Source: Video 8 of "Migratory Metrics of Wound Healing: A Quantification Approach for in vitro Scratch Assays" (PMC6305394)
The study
The authors combine the scratch assay with live imaging of cultured human ovarian cancer cells. They scrape a straight gap in a confluent monolayer with a 200 µl pipette tip, film it, and measure displacement, velocity and number of nearest neighbours of the cells, to tell individual from collective migration.

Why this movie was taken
It is one of three movies (A4, OVCA420, OVCAR3) made with the growth factor TGFβ (10 ng/mL) added; other movies show the same lines with and without serum. This one shows OVCA420, a high-grade serous ovarian adenocarcinoma line. Mitomycin C (10 µg/mL) was added to block proliferation. The protocol puts added factors in serum-free medium. A single greyscale panel; no fluorescent marker is described. The protocol uses a 10X objective on a Leica SP5 microscope at 37°C and 5% CO2, with one image every 30 min. The printed clock runs from 0 to about 16 h. Scale bar 500 µm. The on-screen label reads "OVCA420-TGFb".

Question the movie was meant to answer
How do OVCA420 cells at and behind the scratch edges behave when TGFβ is present, and do they move singly, together, or neither?

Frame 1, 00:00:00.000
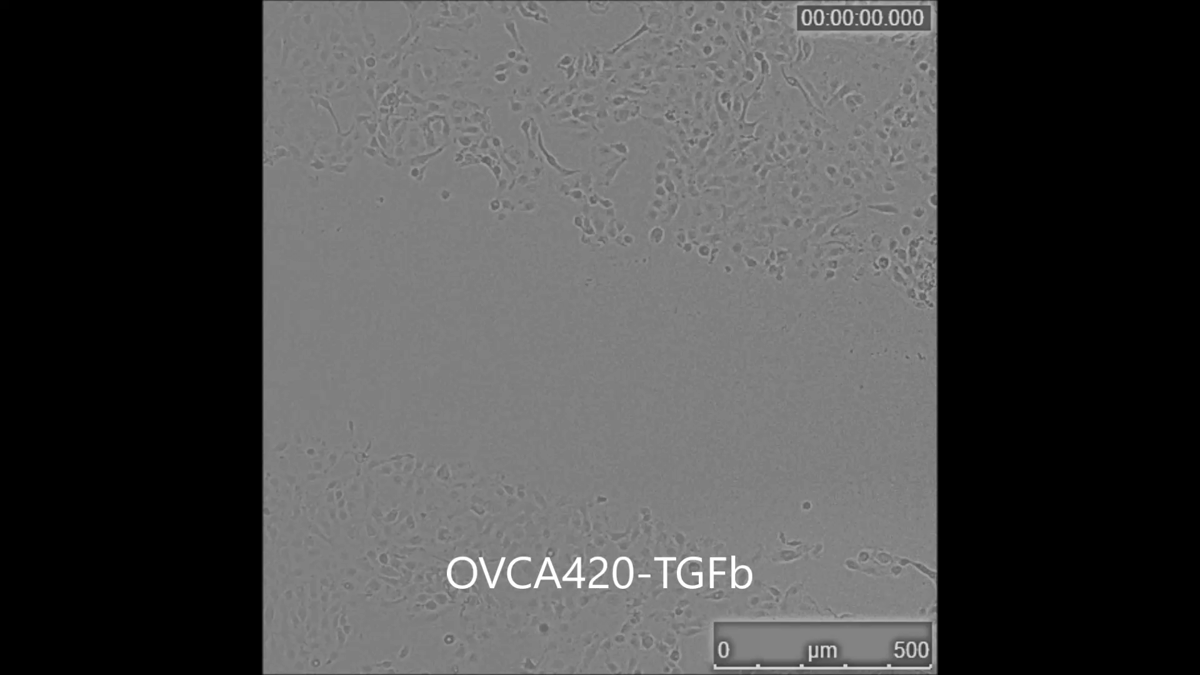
The OVCA420 sheet has just lost a strip of cells to the pipette tip, leaving two facing margins about 0.6 mm apart. These carcinoma cells are of epithelial origin. In epithelial sheets generally, cadherin junctions couple neighbours, and loss of contact on one side lets edge cells polarise, extend Rac- and Arp2/3-driven lamellipodia, grip the substrate through integrins and pull followers along. TGFβ acts through its receptor kinases and SMAD2/3, and in many epithelia it weakens junctions and favours a mesenchymal, more solitary habit over many hours to days. Mitomycin C crosslinks DNA and blocks proliferation, so any closure should come mainly from spreading and migration. The test is whether cells advance as a sheet, scatter singly, or stay put.

At this moment neither margin shows an organised front. The upper edge is ragged, lined by rounded, poorly spread cells and a clump, probably cells damaged or pushed aside by the tip. The lower sheet lies flatter. Most cells behind the edges are compact and polygonal, but the upper sheet has holes, some bordered or crossed by elongated cells with long processes. That mixed morphology is already present at time zero, so shape alone cannot be credited to TGFβ. The gap itself is almost cell-free.

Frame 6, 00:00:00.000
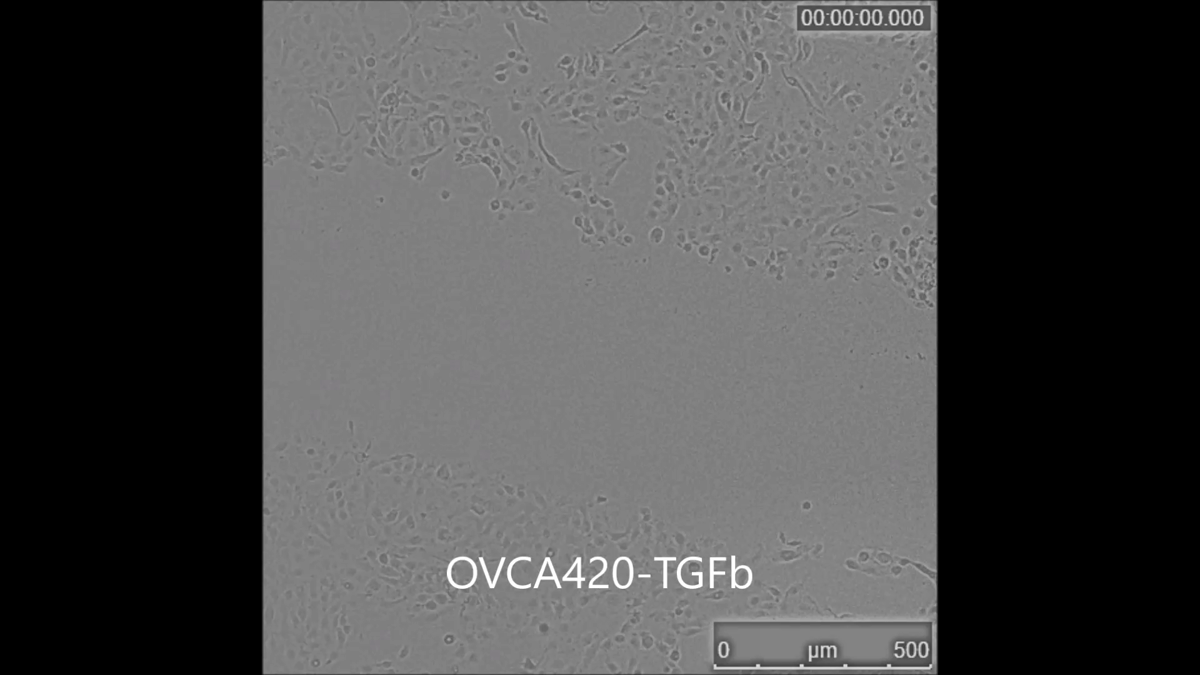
The OVCA420 cells have done nothing new here, because no biological time has passed: the clock still reads zero, and every cell at both margins, including the rounded cells along the upper edge and the small group lying ahead of the lower sheet, keeps its place and shape. This is the same time point held on screen, so the stillness says nothing about whether the cells are slow, stuck or unresponsive to TGFβ. It only fixes the starting positions of the two edges, against which spreading or advance can be judged once the clock moves.

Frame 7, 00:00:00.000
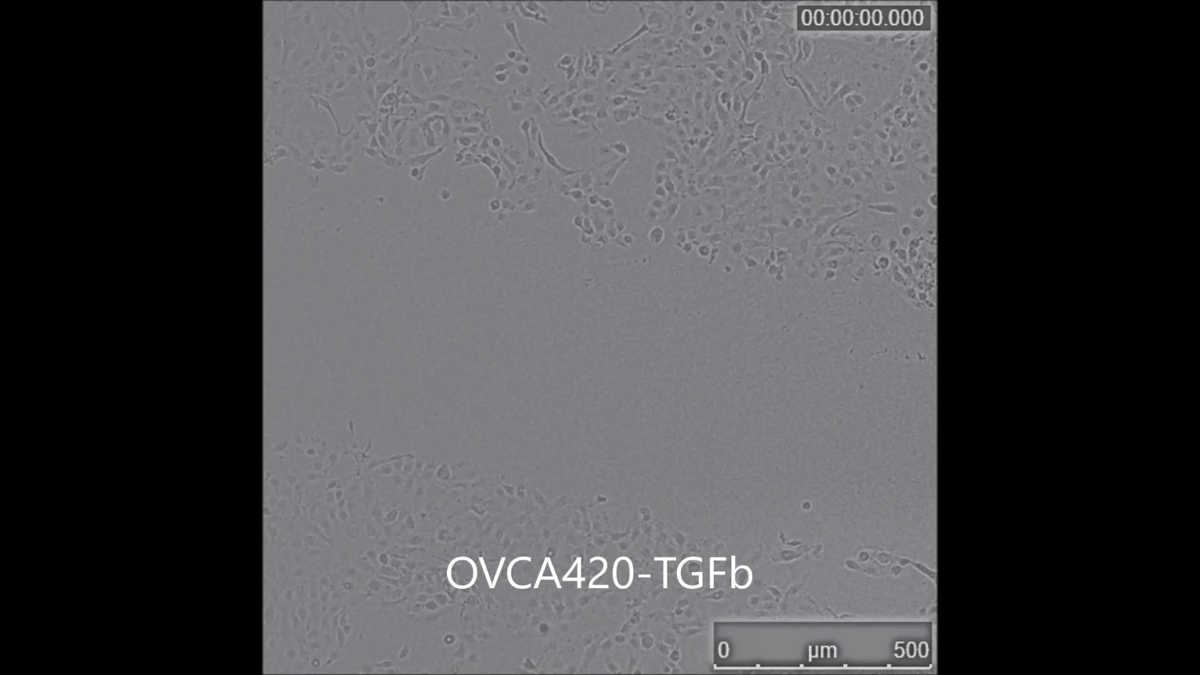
The OVCA420 cells are still at time zero, so neither margin has had any time to respond to the scratch or to TGFβ. The rounded cells below the upper edge, the few cells standing just ahead of the lower sheet and the bare substrate between them are all unchanged. The slight overall shift in tone is in the image, not in the cells. This interval therefore gives no evidence for or against sheet-like or solitary migration. It does confirm that the isolated cells near both margins were there at the start, probably left or displaced by the tip, so they should not later be counted as cells that broke away under TGFβ.

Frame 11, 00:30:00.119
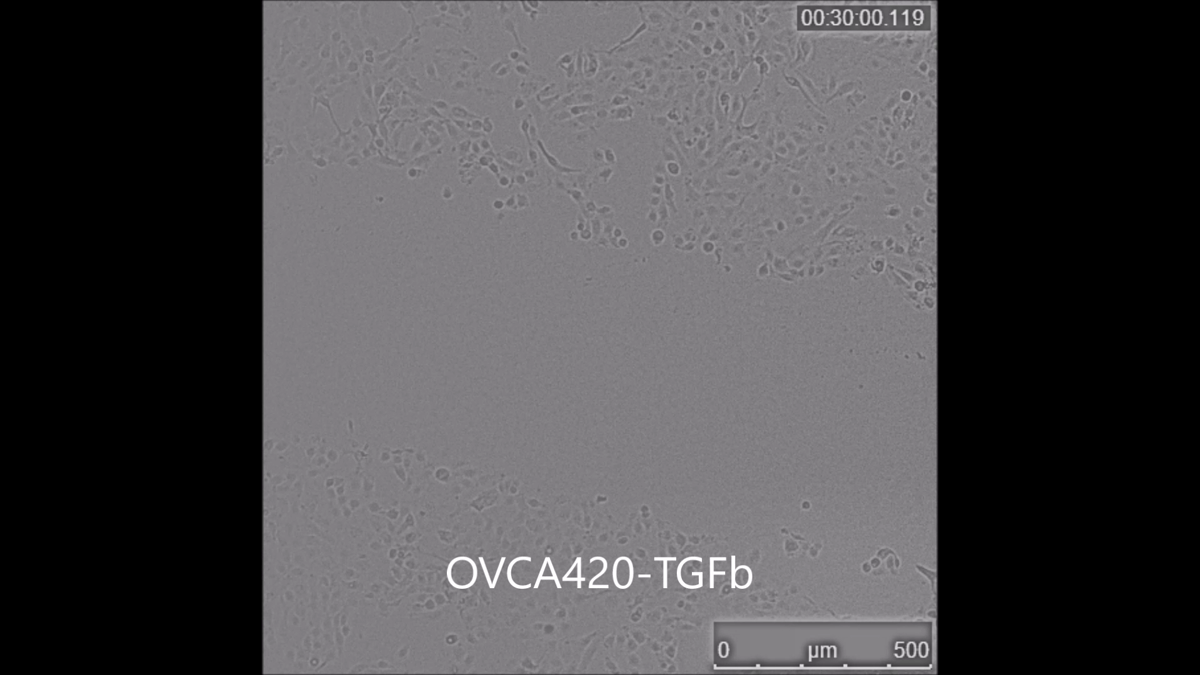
The OVCA420 cells are rebuilding their shape and adhesions, but the sheet is not yet advancing. In this first half hour the bare gap stays about as wide as before, while individual cells change a lot. In the clump at the upper edge, cells have loosened and some now lie elongated on the substrate. So at least some of them are alive and re-attaching, not simply damaged as I first suggested. Nearby edge cells have regrouped into a flatter, curved row.

Other cells do the opposite. The elongated group ahead of the lower sheet has drawn into a compact cluster, separated from its spindly neighbour, and a stretched cell in an upper hole has shortened.

Spreading probably reflects actin protrusion with new integrin contacts, and shortening reflects actomyosin pulling on weak adhesions. Thirty minutes is early for SMAD-driven junction loss. TGFβ can activate Rho faster, but scrape recovery alone could explain this.

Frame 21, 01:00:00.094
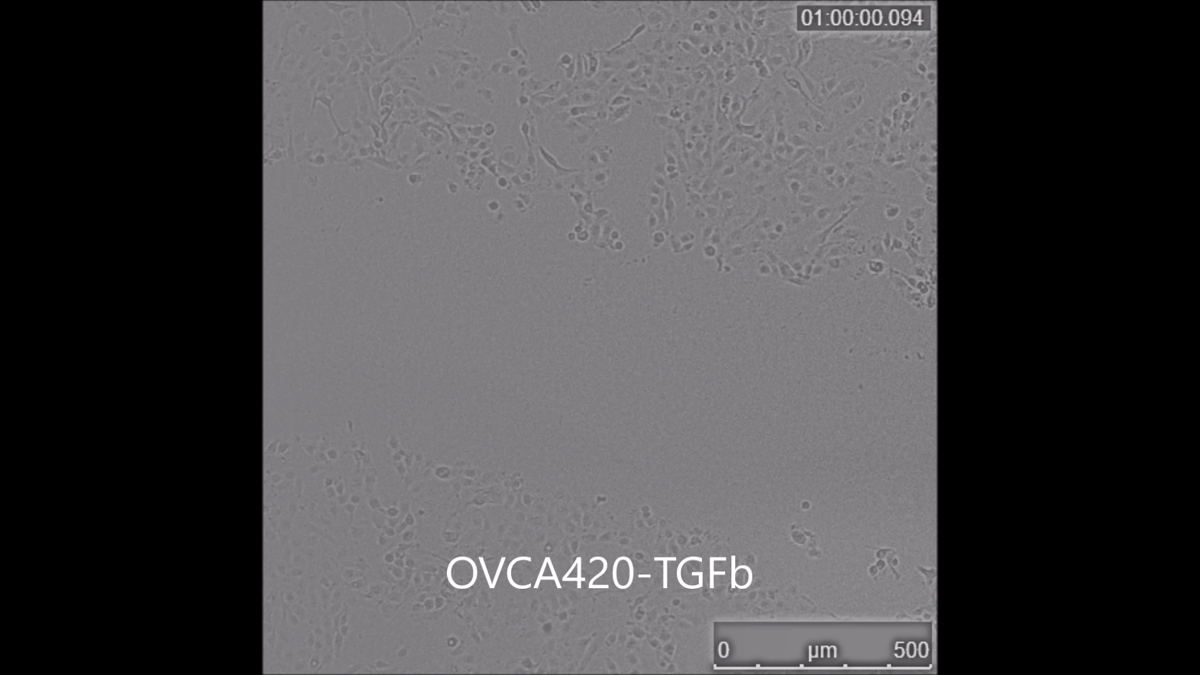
The OVCA420 cells are still rearranging locally rather than advancing as a sheet: after an hour, both margins lie almost where they began and the gap is about as wide as before. The clearest change is at the lower edge, where a low arch of cells has regrouped into a short column. Its outermost cell now sits roughly 30 µm farther into the gap, about a cell or two, though frames 30 min apart leave its identity uncertain. Cells to either side have not followed, so this is not yet a leader pulling a front.

The small group stranded ahead of the lower sheet has rounded into a tighter mass, and the spindly cell near the second cluster has shortened. Probably actomyosin contraction and cell-cell adhesion are outweighing grip on the substrate there. Such clumping argues against wholesale loss of cohesion under TGFβ so far. Long cells in the upper holes largely hold their shape, suggesting stable anchorage.

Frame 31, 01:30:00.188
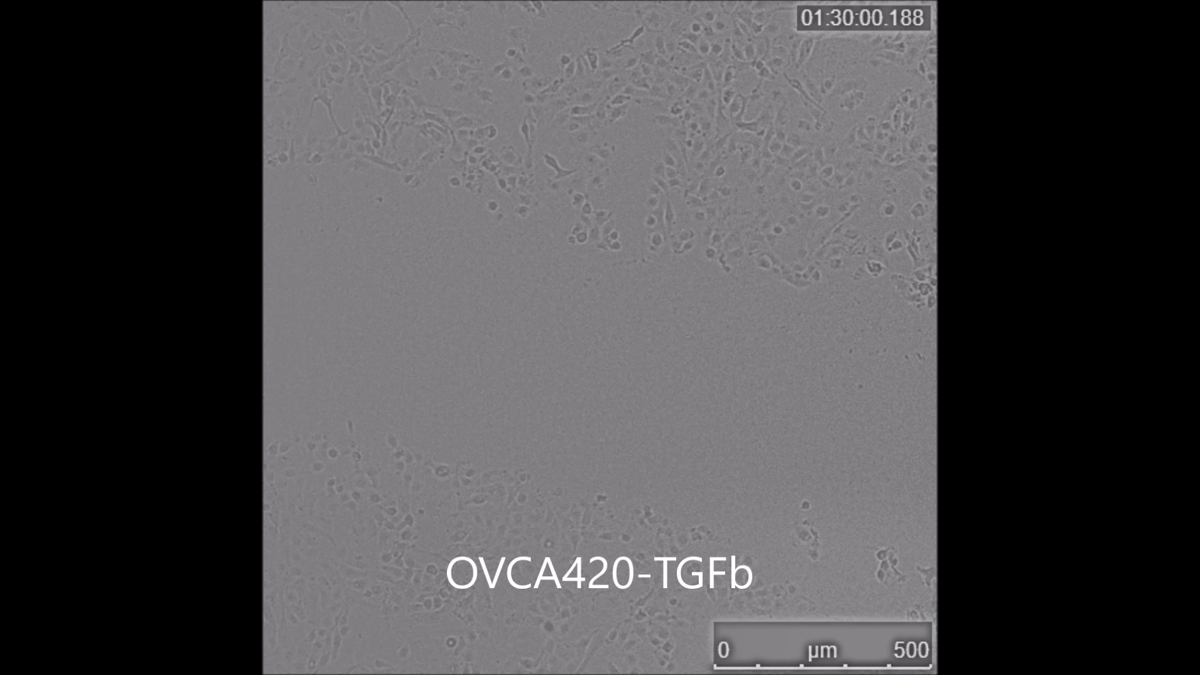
The OVCA420 cells are still remodelling in place: 90 minutes after the scratch, neither margin has advanced measurably and the gap remains open. The lower-edge column has kept its shape, but its outermost cell has gained no further ground. The earlier step therefore now looks like a local regrouping rather than the start of a leader-driven front. The large oval cell beside it seems to have put out a short process toward the column, along the edge rather than into the gap.

At the upper edge, a rounded cell lying just off the margin has apparently flattened against its neighbours, consistent with re-adhesion. In the hole behind, the long bipolar cell has shortened into a thicker, forked body, so its anchorage was less stable than I suggested. Probably one adhesion released and actomyosin pulled the cell body in while new protrusions formed. TGFβ could contribute, but these cells show activity without shared direction, and no clear solitary escape.

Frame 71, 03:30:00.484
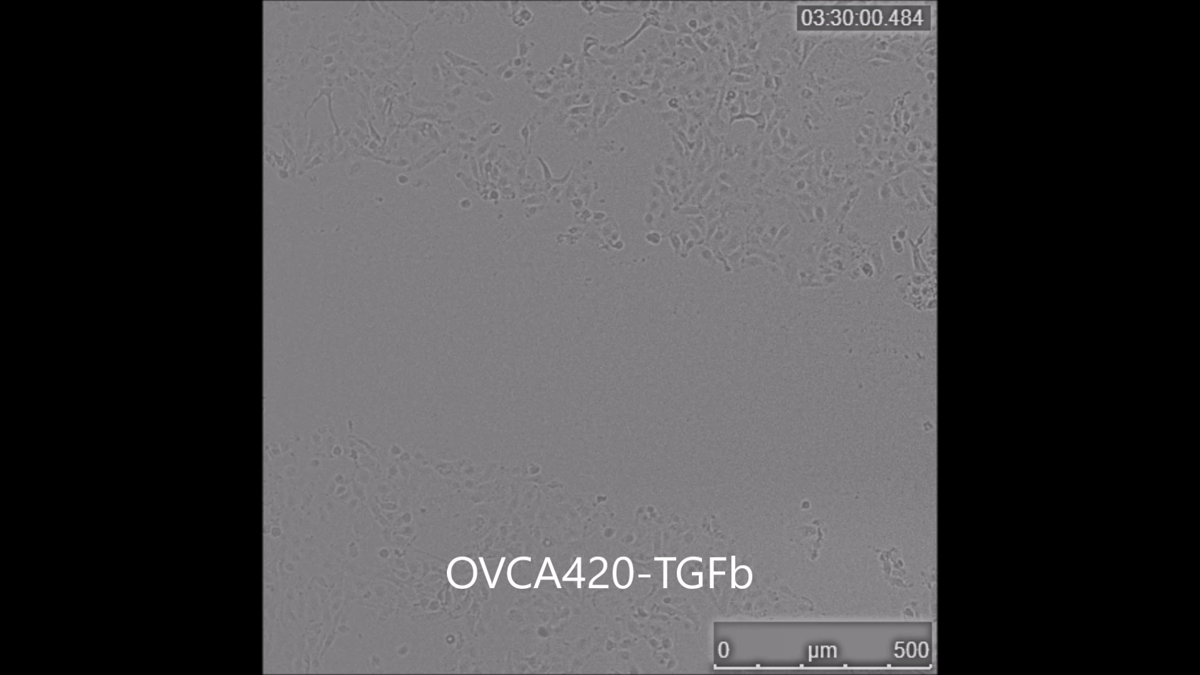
The OVCA420 cells are spreading, and one short stretch of the lower sheet has begun to move into the gap while the rest of both margins stays near its starting line. There, the prominent oval cell has given way to a flatter row, and next to it the border has gained roughly 20 to 60 µm since the scratch, most of it within these two hours. Followers stay close behind, so this looks like local sheet spreading or advance.

Behind the upper edge, many rounded cells have become flatter, angular or spindle-shaped beside their neighbours. Probably integrin adhesions are maturing and actin is flattening the bodies, mostly without a shared outward polarity. One rounded cell near that edge has shifted about 50 µm out into the gap, alone; loose attachment or crawling could explain it.

Cells bordering the upper holes are active: the forked cell has extended two long arms, and a bipolar cell farther back has lengthened, so retraction there was temporary. TGFβ could favour this, but such shapes existed at time zero.

A small body now in the gap appeared suddenly, roughly 270 µm from the nearest visible margin, too fast for crawling, so it probably settled or drifted in.

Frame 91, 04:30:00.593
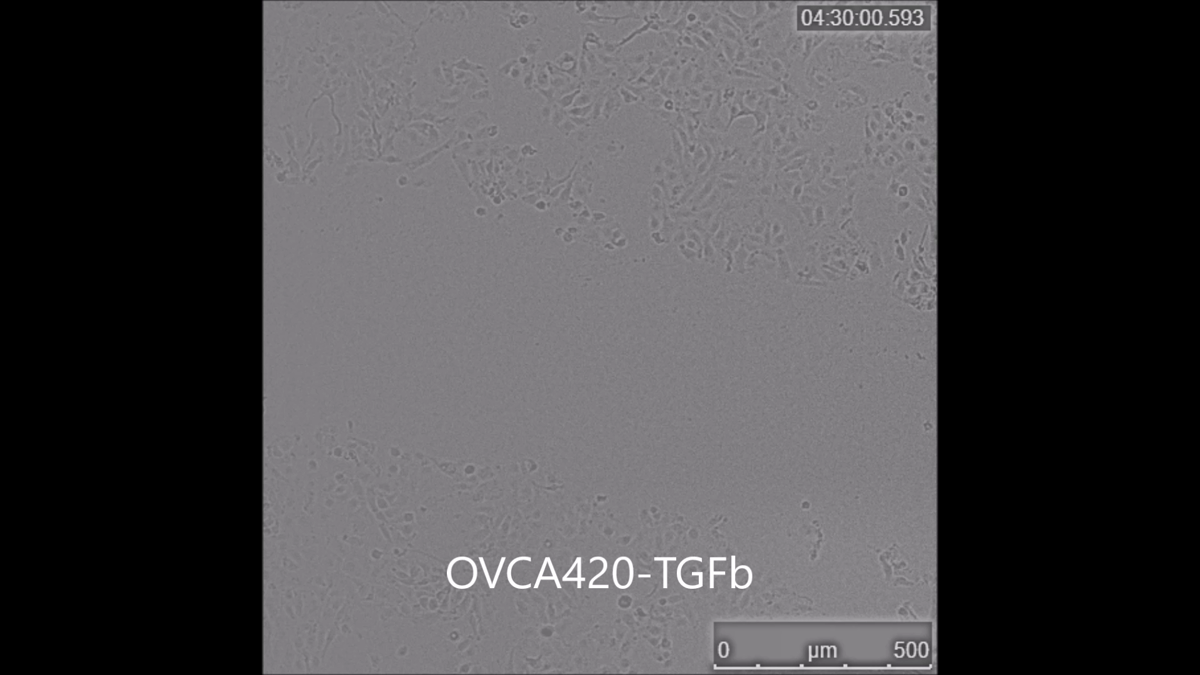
The OVCA420 cells are mostly trading neighbours and attachments within their own sheet: over this hour the margins barely move, and the short forward stretch of the lower edge keeps its gain. The clearest change is in the upper sheet, where the stretched cells partly bridging two islands have withdrawn by 4 h, leaving a wider opening and a single rounded cell that stays round at 4:30. Probably tension broke weak contacts and actomyosin pulled the bodies in; early detachment or death is also possible, and mitomycin makes mitotic rounding less likely.

Rounding is reversible elsewhere: nearby elongated cells bunched into a clump, then partly flattened, and the cluster stranded ahead of the lower sheet is spreading again, so it retains grip.

The rounded cell off the upper edge shifts another 40 µm or so, mostly along the margin and in the same general direction as in the half hour before. The body in the gap and another loose body near the lower sheet do not move, so flow of the medium is an unlikely cause; slow solitary crawling is plausible, though its rounded shape leaves loose attachment open.

TGFβ might favour the broken contacts, but without its control this remains local remodelling plus one moving cell, not general scattering.

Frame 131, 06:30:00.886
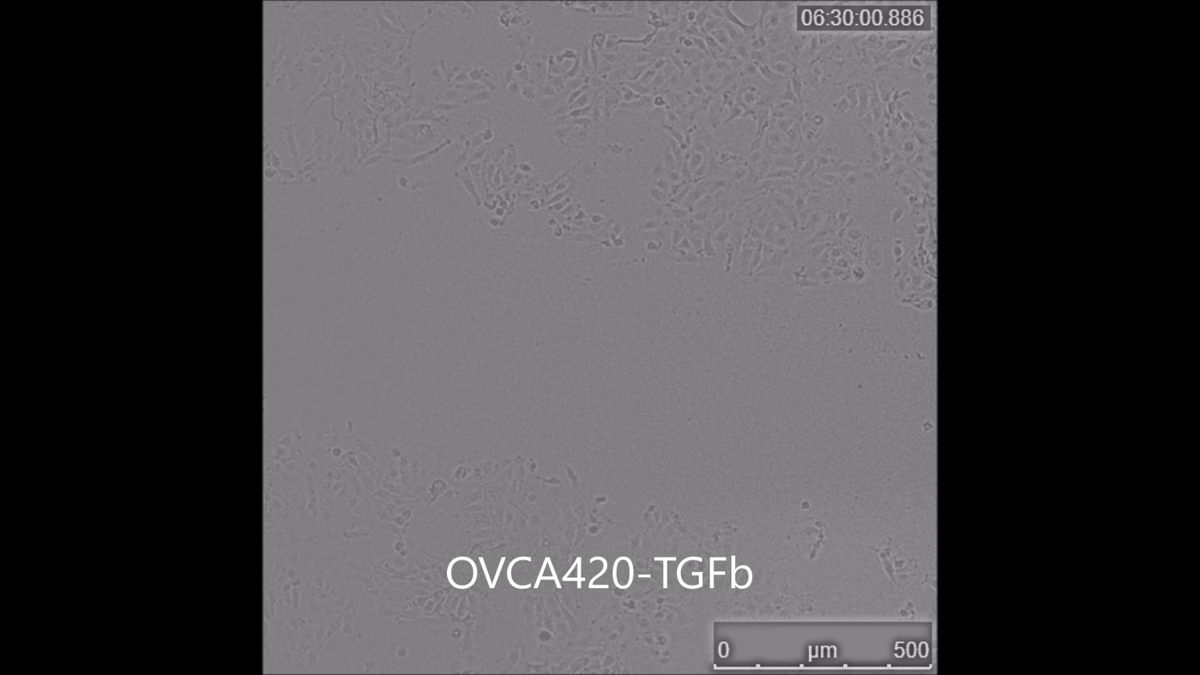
The OVCA420 cells are gaining spread and shape polarity, and in a few places this now carries them slightly into the wound. The forward stretch of the lower edge lies about 45 to 75 µm ahead of its first position, with followers still in contact, and the loose clump hanging from the upper sheet has pushed its tip out by nearly 30 µm. Elsewhere along the upper edge, cells lengthen and some stand at right angles to the margin, yet the margin stays put. Adhesions there are probably firm enough for spreading, while protrusion, contraction and rear release are not coordinated into crawling.

Ground is also gained behind the edge: the compact island at the far end of the upper sheet fans out by roughly 50 µm toward its neighbour, so free substrate alone does not direct these cells into the wound.

The rounded cell off the upper edge moves about 40 µm more and reaches the clump's tip, but stays on its outer side and does not merge. Its persistent course favours slow solitary movement over simple re-adhesion.

One cell at the lower margin becomes a spindle, as does one in the stranded cluster, but neither leaves. TGFβ may promote this elongation; spreading after scraping could also explain it.

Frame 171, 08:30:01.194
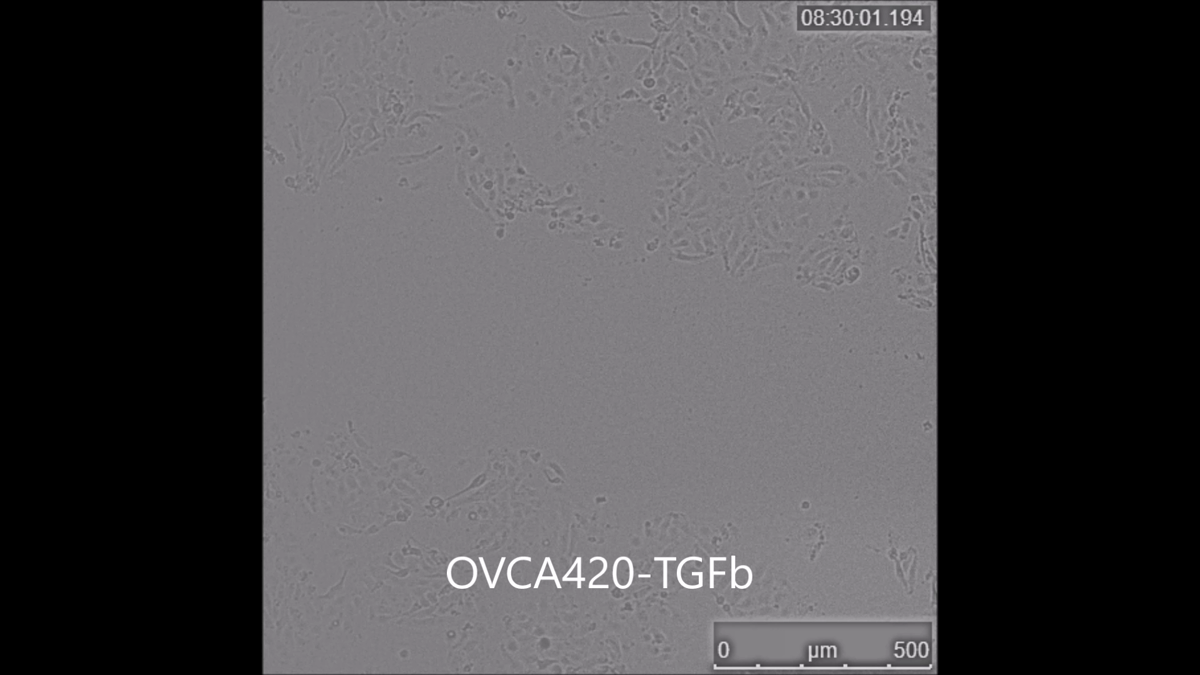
The OVCA420 cells lengthen in several places, and the wound edge is becoming uneven: short stretches creep forward while a neighbouring stretch starts to draw back. The forward part of the lower edge has reached roughly 60 to 100 µm beyond its starting line, still as connected cells. At the end of the upper margin nearest the first holes, a small knot of edge cells has moved a little outward, while beside it the border has begun to recede, leaving one long cell and a rounded one standing off it. Cohesion and contraction probably pull the recessed cells back into their group.

At the upper edge, a cell has stretched parallel to the margin beside others that still point outward. At the lower edge, a long spindle forms against a rounded cell, while a nearby cell extends by 7:30 and then shortens. Such stretching probably reflects tension between attached neighbours rather than a shared front-rear axis. The rounded cell off the upper clump moves about 30 µm farther into the gap.

Deeper in the upper sheet, elongated cells reach toward the far-end island, where two cells round up by 7:30 and become angular again. The stranded cluster extends thin processes without leaving.

There has now been time for SMAD-driven transcription, so TGFβ may favour elongation, but general scattering is absent.

